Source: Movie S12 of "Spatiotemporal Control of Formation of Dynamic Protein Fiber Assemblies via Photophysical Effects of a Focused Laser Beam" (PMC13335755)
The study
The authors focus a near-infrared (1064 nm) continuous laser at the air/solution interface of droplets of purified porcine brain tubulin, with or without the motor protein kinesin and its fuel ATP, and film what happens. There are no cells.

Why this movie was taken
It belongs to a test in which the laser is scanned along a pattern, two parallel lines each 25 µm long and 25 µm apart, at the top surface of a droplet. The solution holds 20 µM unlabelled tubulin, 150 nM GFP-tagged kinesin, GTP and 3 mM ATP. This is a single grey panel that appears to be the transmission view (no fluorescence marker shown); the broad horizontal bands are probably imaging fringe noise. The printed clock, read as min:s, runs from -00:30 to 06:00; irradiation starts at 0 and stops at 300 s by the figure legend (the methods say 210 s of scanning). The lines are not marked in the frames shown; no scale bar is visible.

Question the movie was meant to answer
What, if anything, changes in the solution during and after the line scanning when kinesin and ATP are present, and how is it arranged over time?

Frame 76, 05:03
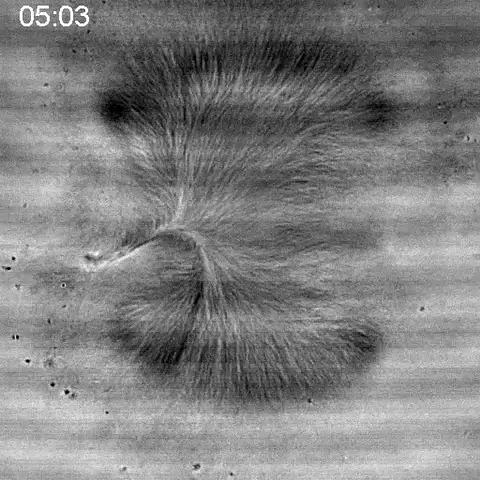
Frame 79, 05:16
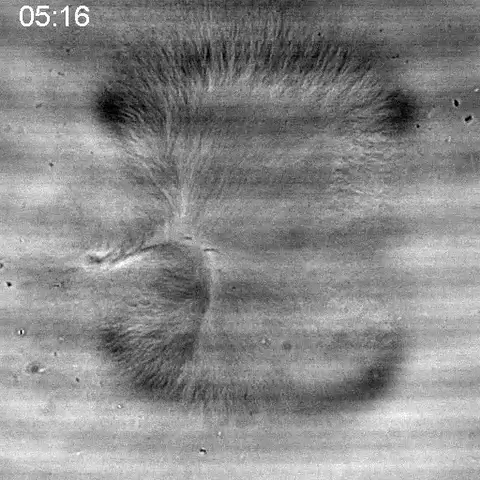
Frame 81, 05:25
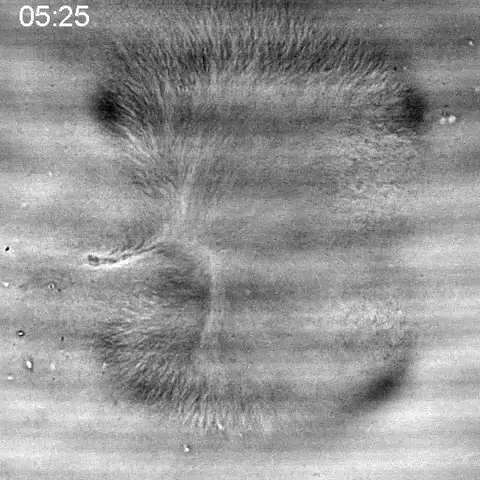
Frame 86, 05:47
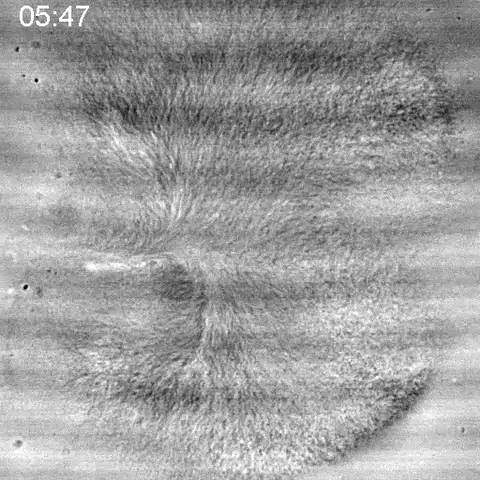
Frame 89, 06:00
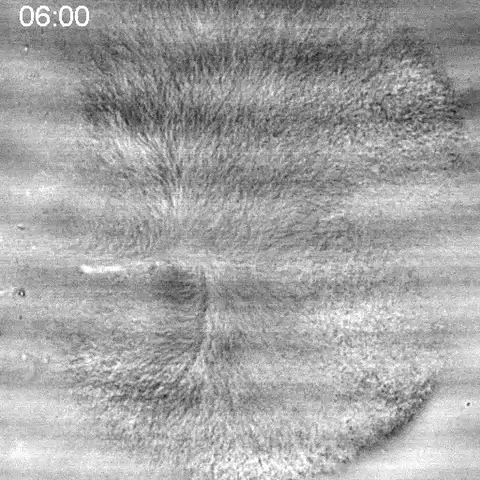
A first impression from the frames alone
Switching the laser off speeds up network spreading instead of letting it relax back. Seen: margins that moved at about 0.05 µm/s during scanning advance at up to about 0.26 µm/s just after 300 s and still at 0.12-0.17 µm/s at 06:00; the network does not recoil or dissolve. The companion GFP-kinesin signal on the lines has mostly gone by 05:20 (earlier notes). Inference: the laser may have been a confining field, by optical force, heating or inflow, acting against an internally extensile network, so removal lets stored stress or ATP-driven sliding act. Passive swelling of a compressed gel, cooling or flattening of the surface are alternatives. A slow decline over 60 s is long for simple thermal recovery of a small heated spot.

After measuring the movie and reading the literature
Network springs outward when the laser stops
When the laser is switched off, the microtubule sheet moves outward faster for some tens of seconds in both scanned movies, one with ATP and one without, so the burst needs no ATP; whether ATP prolongs it cannot be told from one movie each.

First the limits: there is one scanned movie with ATP and one without, no 3D record, and in the ATP movie the fine texture is lost at the stop. The cause cannot be settled here.

The claim is that the network spreads faster, rather than relaxing, when scanning stops. The GFP movie places the stop between 04:58 and 05:03. The dark rim on the right and bottom, at 0.01-0.06 µm/s before, jumps about 3 µm in one frame, runs at 0.23-0.34 µm/s and slows to 0.13-0.15 µm/s. The reader's figures hold for that rim. But the rim is not the outer margin: debris and texture lay beyond it, and it changes shape as the focus changes. Texture displacement confirms a speed-up, from 1.1-1.4% areal expansion per frame to roughly 2-4.5%, ending by 06:00 at 1.0%. So the end state is not faster than before; bulk drift supplies part of the late rim speed.

The key test is Movie S10, the same scan without ATP. Its fibres stay trackable, and expansion steps from about 0.5% to 2.8-3.4% per frame at the same frame, decaying in about 25 s to 1.2%, strongest near the scanned zone. The burst therefore occurs in 2 of 2 scanned movies and does not need ATP. This meets the finding's own refutation condition for ATP as the required cause, and agrees with the laser having held the sheet.

Not everything favours a purely passive account. The ATP movie's expansion lasts about 45 s and peaks late, at 82-85, though the focus changes there too. GFP-kinesin spreads at once with ATP but not without. The summed excess is smaller with ATP by one method and slightly larger by another. S1, a single spot without kinesin, gains area for moments and then folds. A motor-driven part remains possible, about 25%.

The best reading is release of a held sheet by elastic recovery, flattening or tilt, with refocusing exaggerating it in the ATP movie (65%). What held it is untested.

The paper already states mechanical release, elastic deformation and focus change at switch-off, localisation under the laser followed by diffusion, and continued expansion with ATP, all for single spots. Figure 5 prints both scanned conditions 60 s after the stop without discussing it. What is left is a rate, and one ATP-free scanned movie that spreads more than the single-spot text suggests: a note, not a discovery.

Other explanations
1. ATP-driven extension freed by the stop, as a substantial part of the ATP movie's burst: about 25%. For: points (a) and (b) above, about twice the expansion rate while the laser is on (1.4 v 0.7%), and the paper's ATP-dependent expansion after single-spot irradiation. Against: a burst of similar total size occurs without ATP. Areal excess over the earlier trend in frames 75-89 was 0.09 with ATP and 0.14 without by small windows; adding the a check broad-filter values for 75-88 gives roughly 0.17 and 0.14. The order flips with method, so the amplitude does not separate them. The ATP movie is also back to its earlier rate by 86-88 although ATP should remain.
2. Focus or tilt artefact without in-plane motion in the ATP movie: about 10%. For: debris and GFP leave focus, the rim is replaced, fine texture is lost at exactly the fast frames. Against: fibres in S10 can be followed outward across the stop.
3. Microtubule growth: under 5%; cooling should not speed it up in one frame.
4. Cooling or droplet-surface recovery: same passive class, not separable here.
5. Splice: rejected, clock steps are even and brightness drifts gradually.
Tests needed and not runnable: more movies per condition, laser re-start, 3D imaging, ATP depletion at the stop.

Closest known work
PMC13335755 (source, opened): same release, elastic deformation, refocusing and continued ATP expansion, in single-spot work. Left as new: only the rates, and that the one scanned movie without ATP also bursts outward and keeps creeping, where the single-spot text says no significant change after slight deformation. PMC10165807 (passages opened): nearest outside paper; light-clustered kinesin drives extensile flow that stops, with slight straightening and partial relaxation, when light is removed. There light activates motors, here it heats and traps. Not opened, abstracts only: PMC9464242 (optical binding outside the focus at an interface) and PMC11383436 (light-dimerised kinesin contracting a network).

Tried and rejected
First PIV script gave no output; replaced and checked on synthetic expansions. Re-run with wide windows and two filters: S10 is insensitive to filter; the ATP movie is not. My earlier statement that the two bursts have the same size and that the ATP peak is milder is withdrawn: it depended on small windows. Kymographs with and without baseline subtraction. Rim as sole front rejected. Uniform magnification rejected for S10 by radial profile. GFP loss not read as kinesin release: it fades in both conditions and coincides with defocus. S1 texture area includes diffraction fringes, so it is only a rough guide.

